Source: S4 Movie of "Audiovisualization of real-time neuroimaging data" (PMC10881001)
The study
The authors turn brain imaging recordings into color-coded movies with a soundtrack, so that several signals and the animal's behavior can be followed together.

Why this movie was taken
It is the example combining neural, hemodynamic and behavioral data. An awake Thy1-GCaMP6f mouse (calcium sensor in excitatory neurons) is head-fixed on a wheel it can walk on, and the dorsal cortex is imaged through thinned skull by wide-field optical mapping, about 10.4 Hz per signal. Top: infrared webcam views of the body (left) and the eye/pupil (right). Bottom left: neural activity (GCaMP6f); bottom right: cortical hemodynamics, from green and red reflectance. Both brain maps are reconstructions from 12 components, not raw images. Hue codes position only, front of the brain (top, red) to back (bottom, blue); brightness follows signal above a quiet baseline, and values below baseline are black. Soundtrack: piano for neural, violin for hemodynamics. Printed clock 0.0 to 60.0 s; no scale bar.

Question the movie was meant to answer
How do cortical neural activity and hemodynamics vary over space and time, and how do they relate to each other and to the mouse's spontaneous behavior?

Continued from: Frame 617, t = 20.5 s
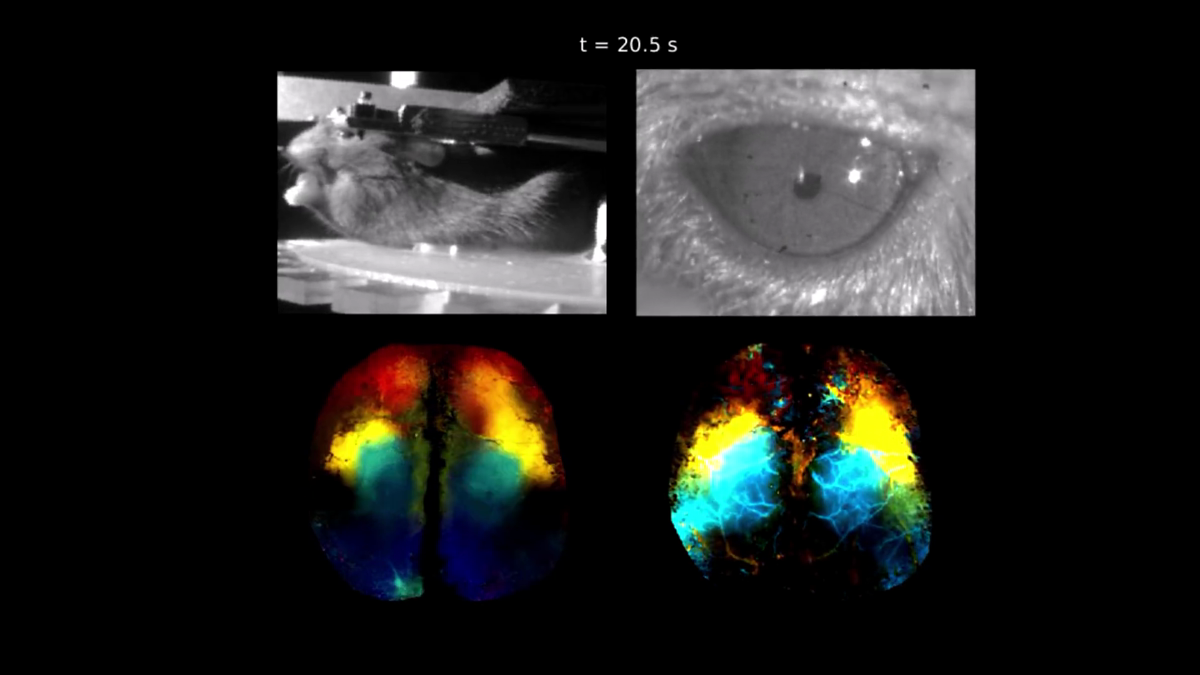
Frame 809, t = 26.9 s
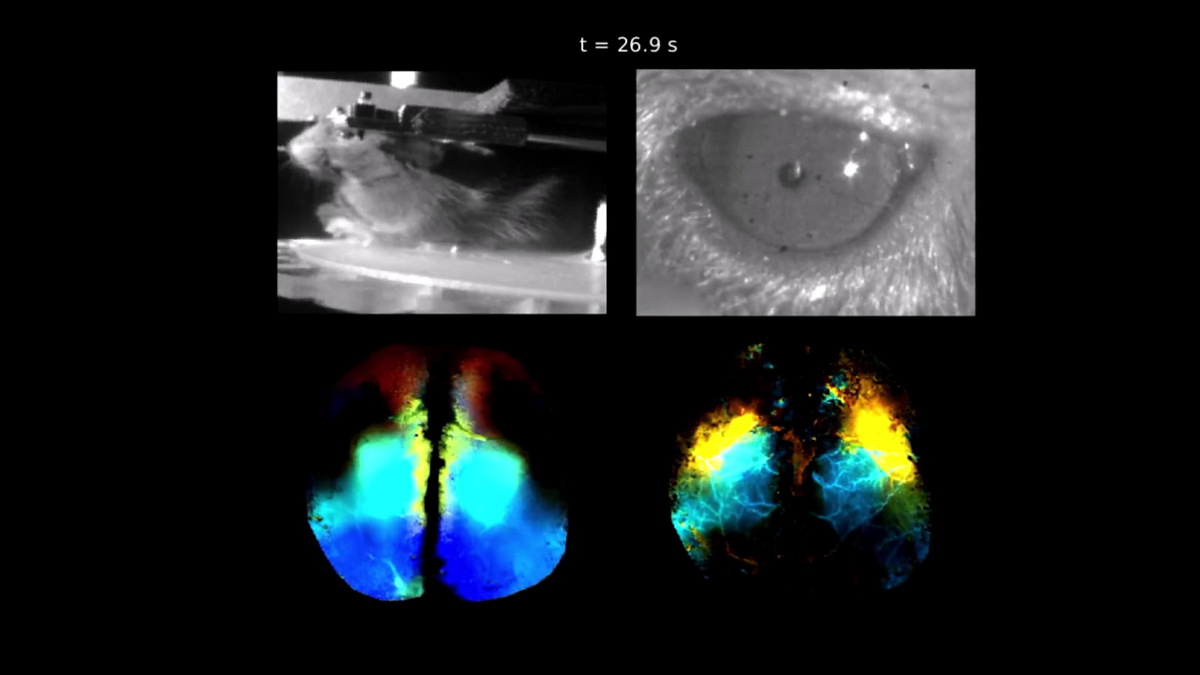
The mouse ends its forepaw-to-face episode, pauses briefly and then launches into whole-body movement, and its limb and trunk cortex switches on during the pause. The paws keep changing position at the face until about 26.3 s, probably grooming, though the stroke rhythm is undersampled. Frontolateral GCaMP6f meanwhile waxes and wanes: a burst at 21.3 s also reaches limb and posterior cortex, and troughs near 21.9 and 25.0 s separate the later peaks at about 23.7 and 25.6 s. It then collapses by 26.3 s. From 26.4 to 26.8 s the body is still, yet the eye turns at 26.5 s and central and posterior calcium becomes intense by 26.6 s. Only at 26.9 s do the forepaws drop and trunk and wheel move. Limb and trunk cortex therefore leads this movement by about 0.4 s, so preparation or the command to move is more likely than limb feedback to start it; the 12-component reconstruction may sharpen the regional switch.

The vessels still largely reflect the earlier activity: frontolateral blood is only slightly reduced, and central blood has not risen. That fits delayed local coupling, but the central rise must still follow. The pupil is still small, so arousal dilation does not precede this activation.

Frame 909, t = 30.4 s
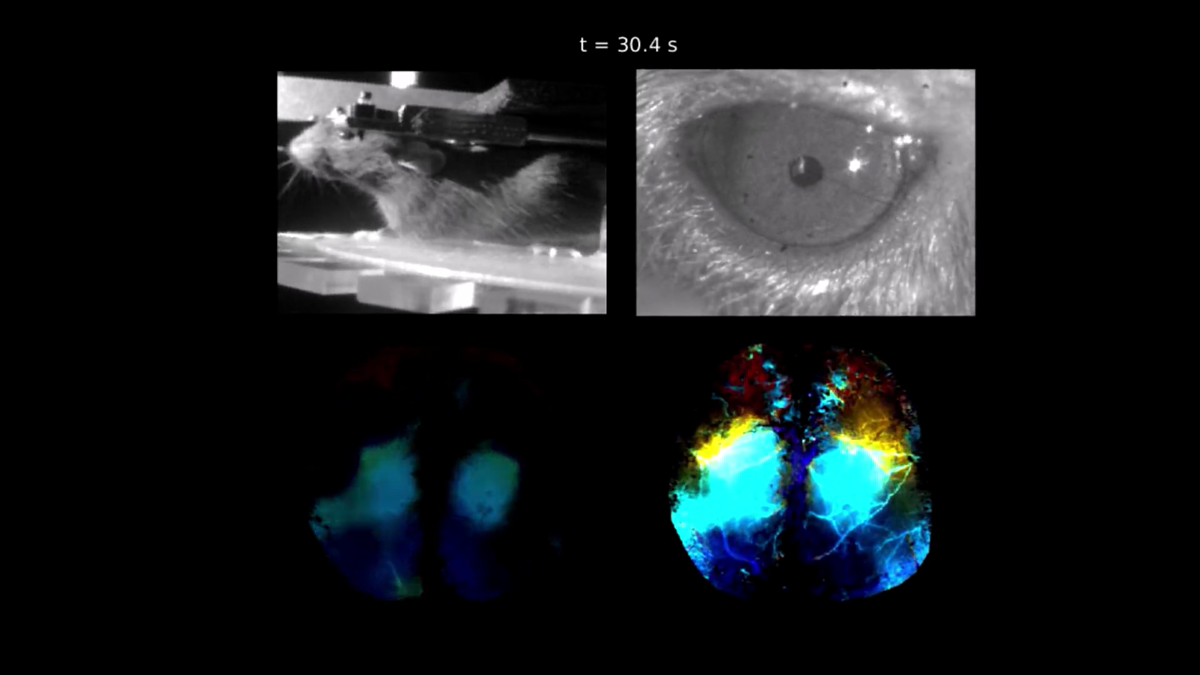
The mouse runs or walks through a bout and then slows, and limb and trunk cortex follows it. Medial central and posterior GCaMP6f stays intense while the wheel turns and the trunk is stretched low through 28.7 s, apart from a short dip near 28.2 s. It weakens by 29.8 s and nearly vanishes by 30.4 s as the wheel slows and the body gathers up. Losing locomotor drive and limb feedback together would explain this fall.

The awaited vascular response arrives: central blood begins to rise by 27.5 s, about a second after calcium became intense there, is strong by 28.7 s, and stays high after calcium has fallen. This supports delayed local coupling, with slow vessel recovery outlasting the neurons. Hemoglobin absorption may exaggerate the calcium fall, but central blood was already high before it. Posterior blood rises less and later, despite strong calcium there, and frontolateral blood partly fades.

The pupil begins to widen within a few tenths of a second of the first step, grows steadily, and peaks near 29 s at almost one and a half times its starting diameter. Arousal therefore rises with the movement rather than after it, and the pupil takes about two seconds to reach full size.

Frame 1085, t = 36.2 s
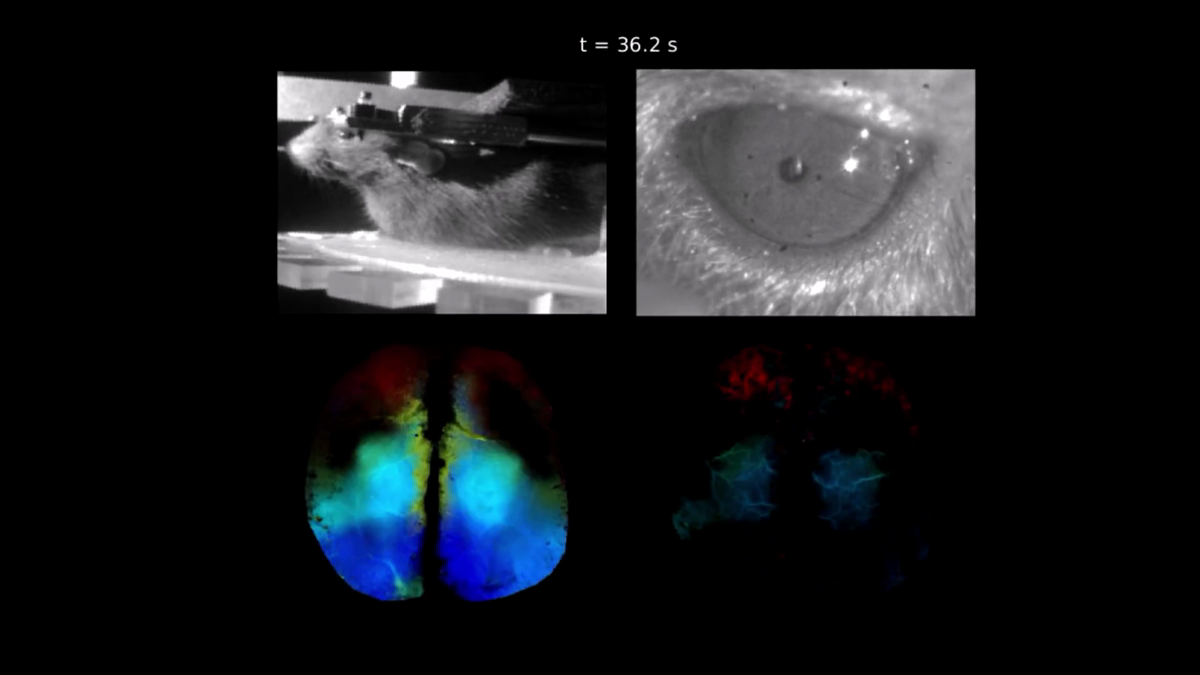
After one more step the mouse stands still and its limb and trunk cortex idles, then ignites again before the body moves. GCaMP6f rebounds at 30.5 s with a short step that ends by 31.0 s, so the fall at 30.4 s was a dip. It then declines through weak central and posterior pulses about half a second apart and is almost absent from 34.4 to 35.1 s, as expected with little locomotor drive or limb feedback. At 35.3 s posterior and limb cortex and the midline strips, perhaps medial motor or cingulate cortex, activate weakly as a whisker leaves the eye. The eye then turns at 36.1 s and central and posterior calcium is intense by 36.2 s, while trunk and wheel are still motionless. This again looks like preparation.

Central blood stays high until 32 s, fluctuates, dips at 33.3 s and partly refills by 34.6 s while calcium is nearly absent, so local coupling cannot explain everything. It weakens from 35.2 s and collapses between 36.0 and 36.2 s, opposite to calcium and too fast for vessel constriction. In other head-fixed mice intracranial pressure rises before locomotion [PMC8802326], which might squeeze blood out; lost hemoglobin absorption could exaggerate the calcium surge. The pupil holds its size, so dilation does not precede the surge.

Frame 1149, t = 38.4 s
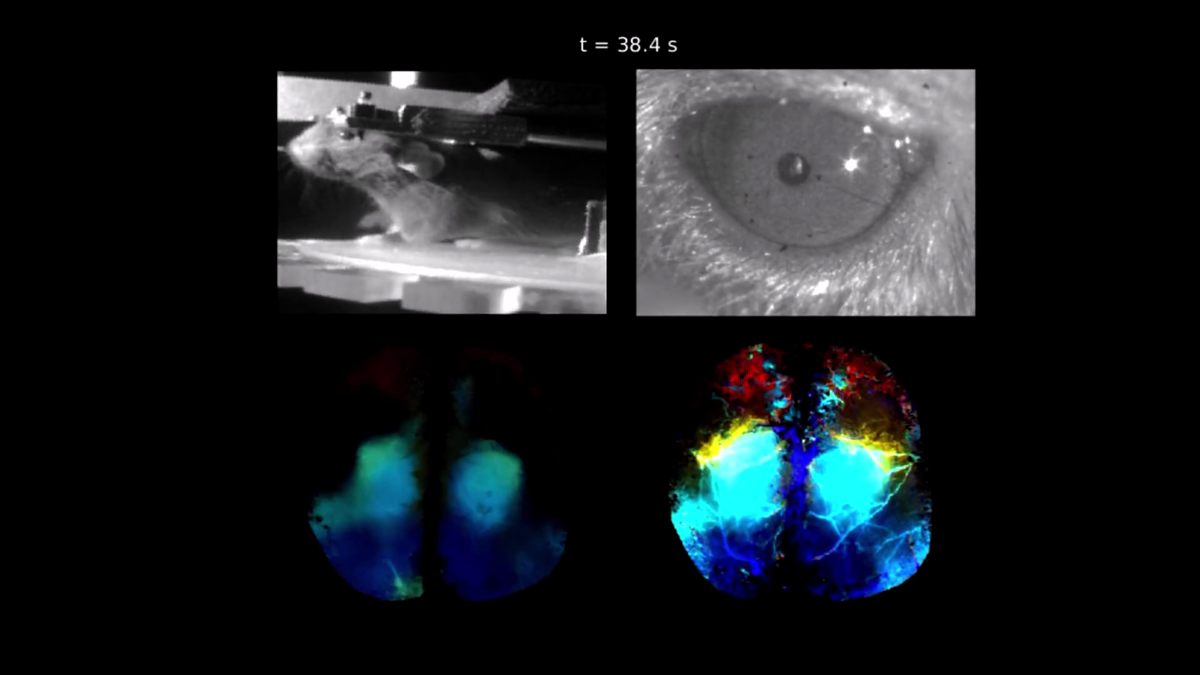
Excitatory activity spreads from limb and trunk cortex across both hemispheres, and a moment later the mouse breaks into a vigorous run. GCaMP6f is intense almost everywhere by 36.4 s, including frontolateral cortex, and trunk and wheel first move at 36.5 s, so the cortex-wide surge leads the run. The frontolateral silence of earlier whole-body movements is thus not a fixed rule. Central calcium stays high while the wheel blurs through 38.0 s, then collapses by 38.4 s as the wheel slows, probably as locomotor drive and limb feedback fall.

Blood is almost wholly below baseline from 36.3 to 36.9 s, refills central vessels by 37.3 s, about a second after calcium became intense there, and reaches posterior and frontolateral cortex by 38.4 s. This supports delayed coupling, and posterior vessels now respond more clearly. The midline fills later, by 38.0 s, possibly as oxygenated blood drains into the sinus. Central calcium outlasting the blood dip argues that it is real, although hemoglobin may exaggerate its surge and fall.

The pupil starts to widen as the run begins and is about a quarter larger by 38 s, so arousal rises with the movement and the pupil peaks later.

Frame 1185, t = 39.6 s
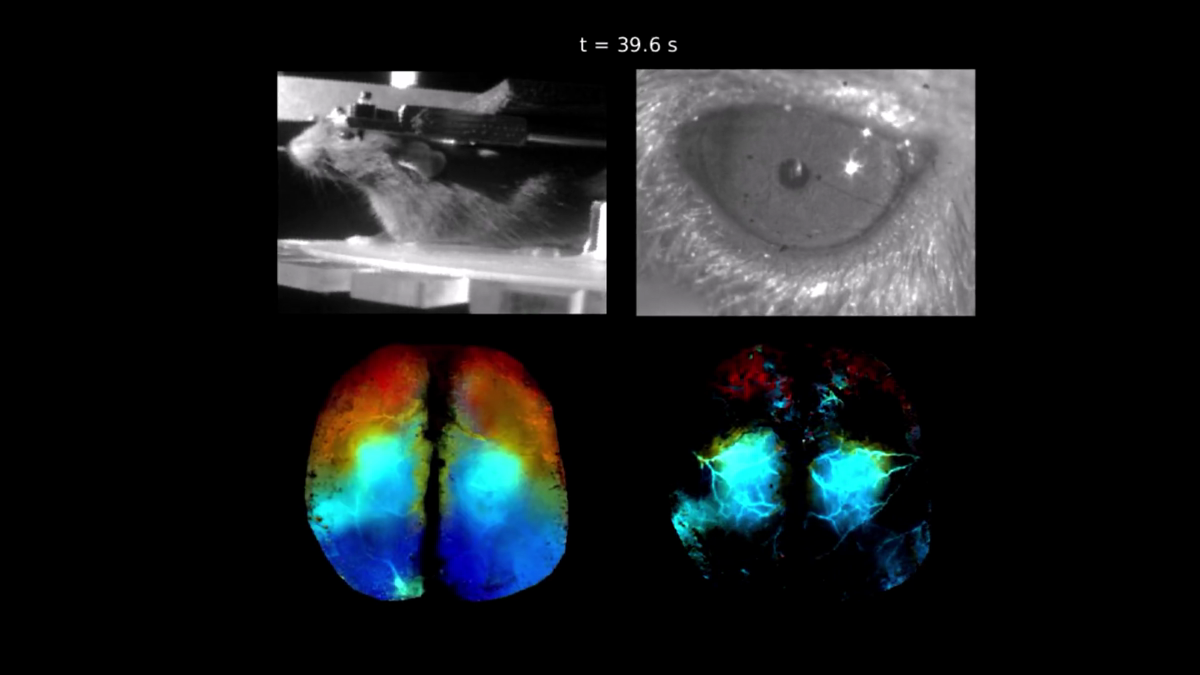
The mouse keeps moving, and excitatory activity re-expands from limb and trunk cortex across both hemispheres. GCaMP6f recovers by 38.6 s, fluctuates, and by 39.6 s is strong everywhere, including frontolateral motor and somatosensory areas, while the wheel keeps advancing and the trunk stretches from its gathered posture. Renewed limb drive and feedback probably contribute. A lateral patch in one hemisphere, perhaps whisker cortex, peaks near 39.0 s as a whisker begins crossing the eye, although this area was already the brighter side. The drop at 38.4 s was thus a brief dip, not the end of the movement.

Blood goes the other way: midline, posterior and frontolateral signals fade from about 39.0 s, while central cortex and its branching vessels stay filled. This could be a delayed response to the calcium dip, with central vessels recovering slowly. However, vessel-like traces in the calcium map suggest that falling hemoglobin absorption exaggerates the surge. The pupil changes little, so no new arousal step accompanies it.

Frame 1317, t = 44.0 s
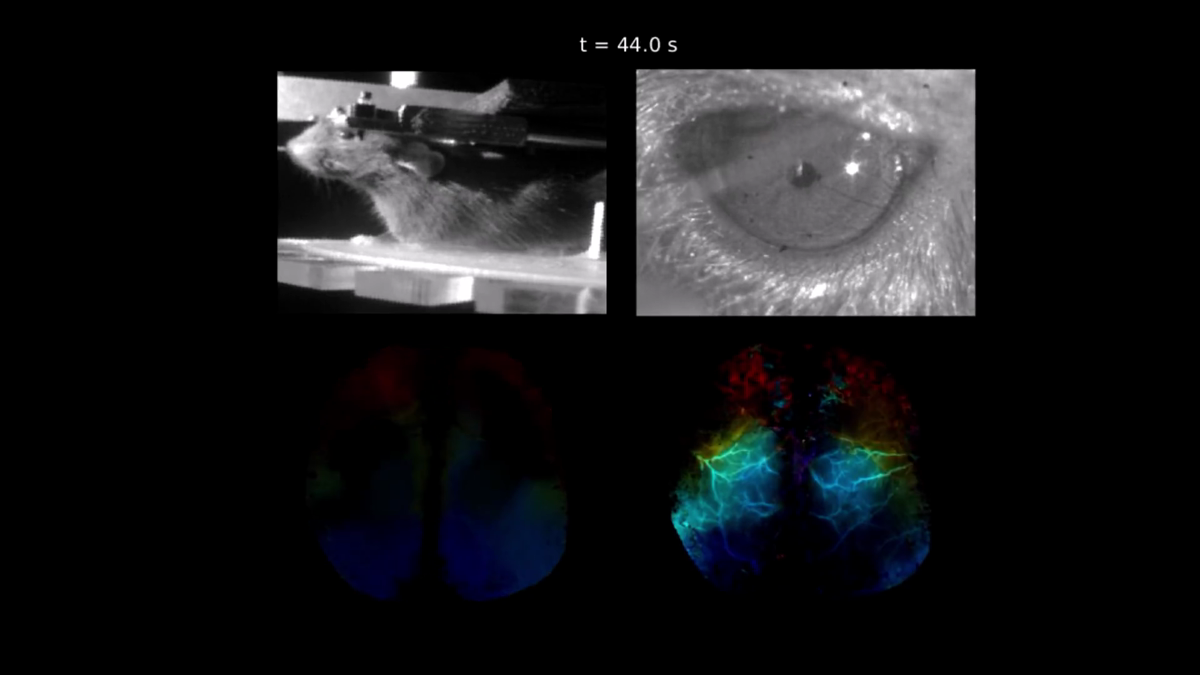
The mouse takes its last steps and pauses, yet its excitatory network stays active for several seconds before falling quiet. The wheel is still moving at 40.0 to 40.3 s and stops by 40.5 s as GCaMP6f dips, mainly frontolaterally. Calcium rebuilds from 41.0 s, is strong across both hemispheres by 41.8 s, and flares over limb and trunk cortex at 43.0 to 43.1 s, just after the eye turns. Only a slight trunk and wheel shift follows, at 43.6 s, so limb and trunk cortex can be active without locomotion, which weakens the movement link; the flare may prepare that small shift. Blurred bands across the eye at 41.0 to 42.5 s suggest whisking, so facial drive and feedback may contribute. Calcium then nearly vanishes by 44.0 s. The pupil narrows after the steps and stays small, consistent with easing arousal.

Blood is high centrally and along the midline at 40.3 s, almost disappears by 41.8 s, briefly and partly refills near 42.4 s, then brightens through central and frontolateral vessels from 43.5 to 44.0 s. That late rise could be a delayed response to the sustained calcium. However, the two signals are repeatedly opposite, and vessel traces persist in the calcium map, so residual hemoglobin absorption probably exaggerates both the surge and the collapse.

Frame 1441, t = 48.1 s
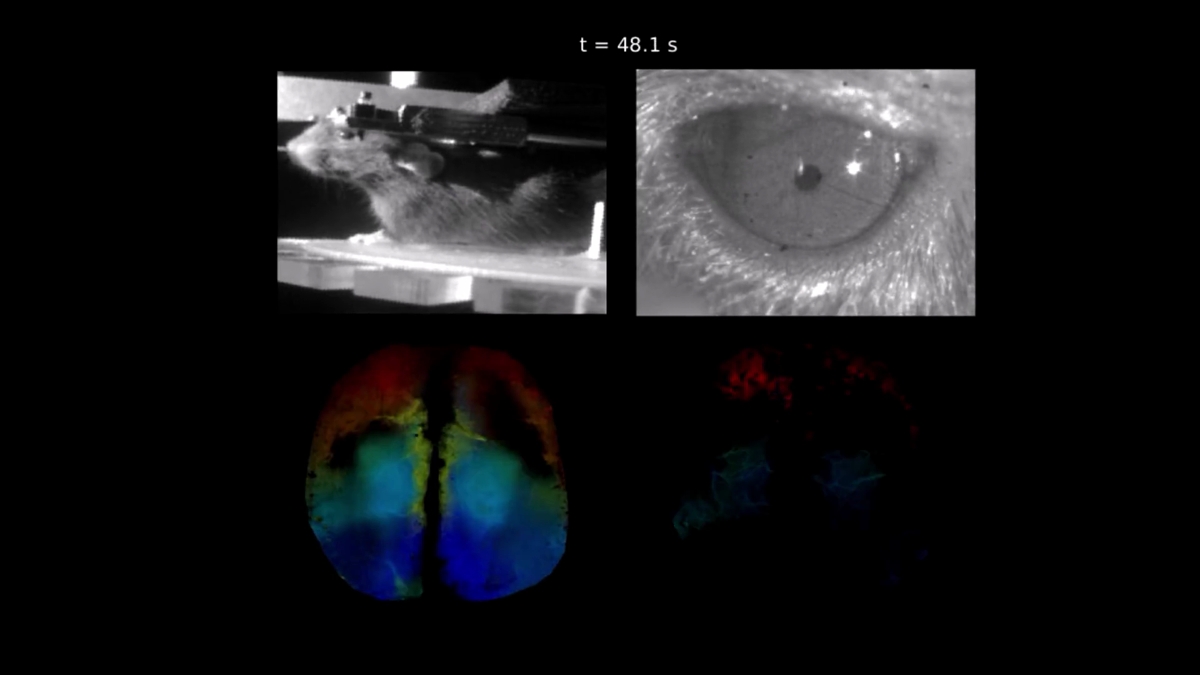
The mouse stays put but moves its whiskers, and its excitatory network reignites in short pulses. GCaMP6f flickers weakly and is almost absent at 44.5 to 44.7 s. Paired lateral patches, probably whisker cortex, stand out by 45.3 s as blurred whiskers cross the eye, and both hemispheres surge by 46.0 s. Activity is nearly gone again at 47.0 s, then limb and trunk cortex returns abruptly by 47.2 s, before small trunk and forepaw shifts at 47.6 and 47.8 to 48.0 s. This return could therefore reflect preparation as well as postural adjustment.

Blood rises and falls just as often. It peaks near 44.3 s, about a second after the earlier sustained calcium, but almost vanishes by 45.5 s as calcium starts to rebuild. It refills by 46.4 s, about half a second after the 46 s surge, dims at 46.9 s and peaks again at 47.4 and 47.8 s. It then nearly vanishes between 47.8 and 48.1 s, too fast for vessel constriction; strain-driven blood shifts or brain motion may contribute. Central calcium at 47.2 s is strong while some blood signal remains, so hemoglobin alone is unlikely to generate it. The pupil does not change measurably, so no arousal step accompanies these pulses.

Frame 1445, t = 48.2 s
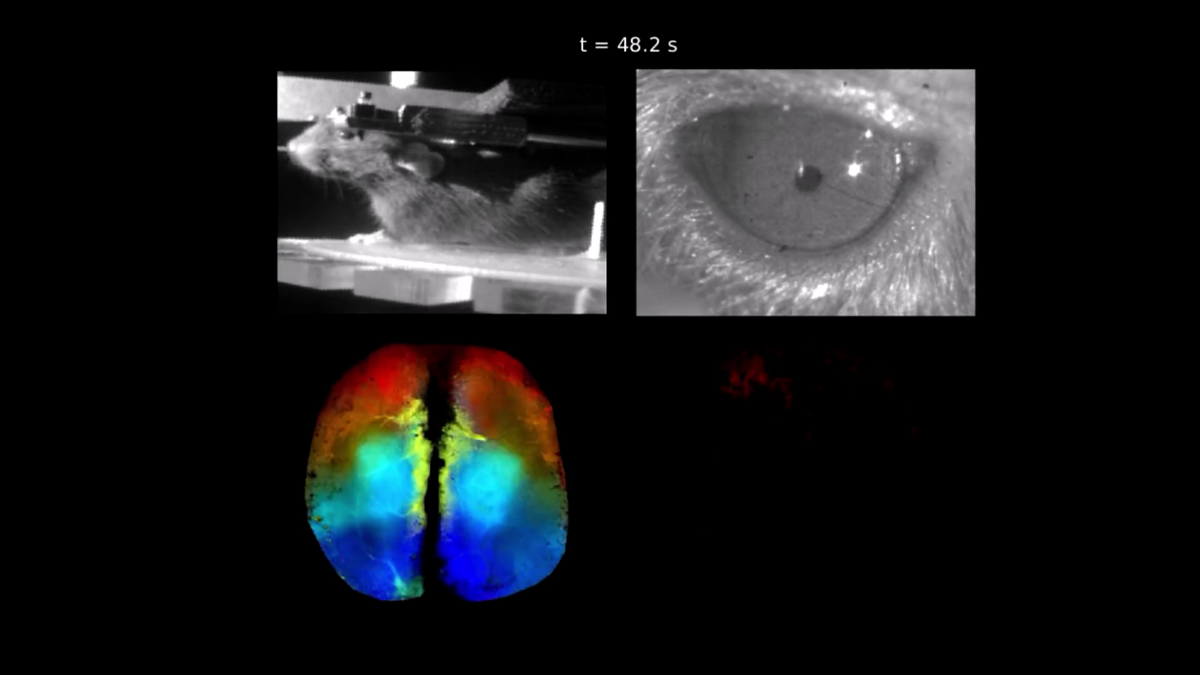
The excitatory network ramps up across both hemispheres within a tenth of a second. GCaMP6f strengthens most in the already active limb and trunk cortex and along the medial strips, and it fills the frontolateral gap that was below baseline at 48.1 s. GCaMP6f can rise this fast, so a shared motor or arousal-related drive could be recruiting these areas. The trunk, forepaw and wheel barely change between these two moments, so the surge is not matched to a new limb movement; it may be preparation, or a response to the posture shift just before.

The hemodynamic signal loses its central vessels and keeps only a frontal trace. Arterioles cannot constrict that quickly, so blood displacement or brain motion remains likelier, and lost hemoglobin absorption may inflate the calcium rise. The same pairing of cortex-wide calcium and missing blood accompanied the vigorous run near 36.5 s. The pupil is unchanged, as expected if arousal dilation trails.

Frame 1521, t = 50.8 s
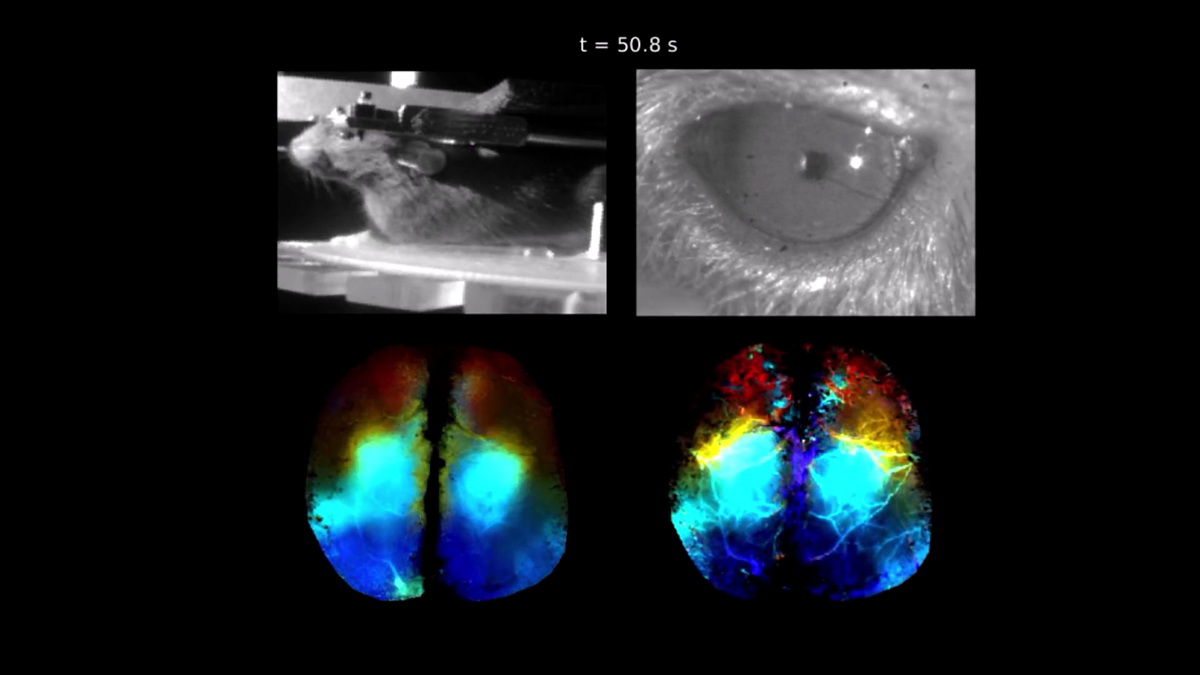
The mouse goes into another whole-body movement, probably a run, and limb and trunk cortex drives a delayed filling of its own vessels. The trunk stretches and gathers as the wheel shifts from 48.7 s, soon after the cortex-wide surge, which favors preparation for that surge though the earlier posture shift remains possible. GCaMP6f stays intense in both hemispheres and peaks near 49.9 s, consistent with locomotor drive plus limb feedback. By 50.8 s the frontolateral signal has faded while central calcium persists.

Blood reappears faintly in central vessels at 48.7 s, builds slowly until 49.9 s, then rises steeply and spreads frontolaterally and posteriorly by 50.8 s. This resembles the run after 36.5 s, with slower refilling. The midline fills as well, plausibly venous drainage. Central calcium and blood are now high together, so coupling is more convincing there; frontolaterally, hemoglobin absorption may deepen the calcium fall. The eye shifts but the pupil stays small, so clear arousal dilation has not yet appeared.

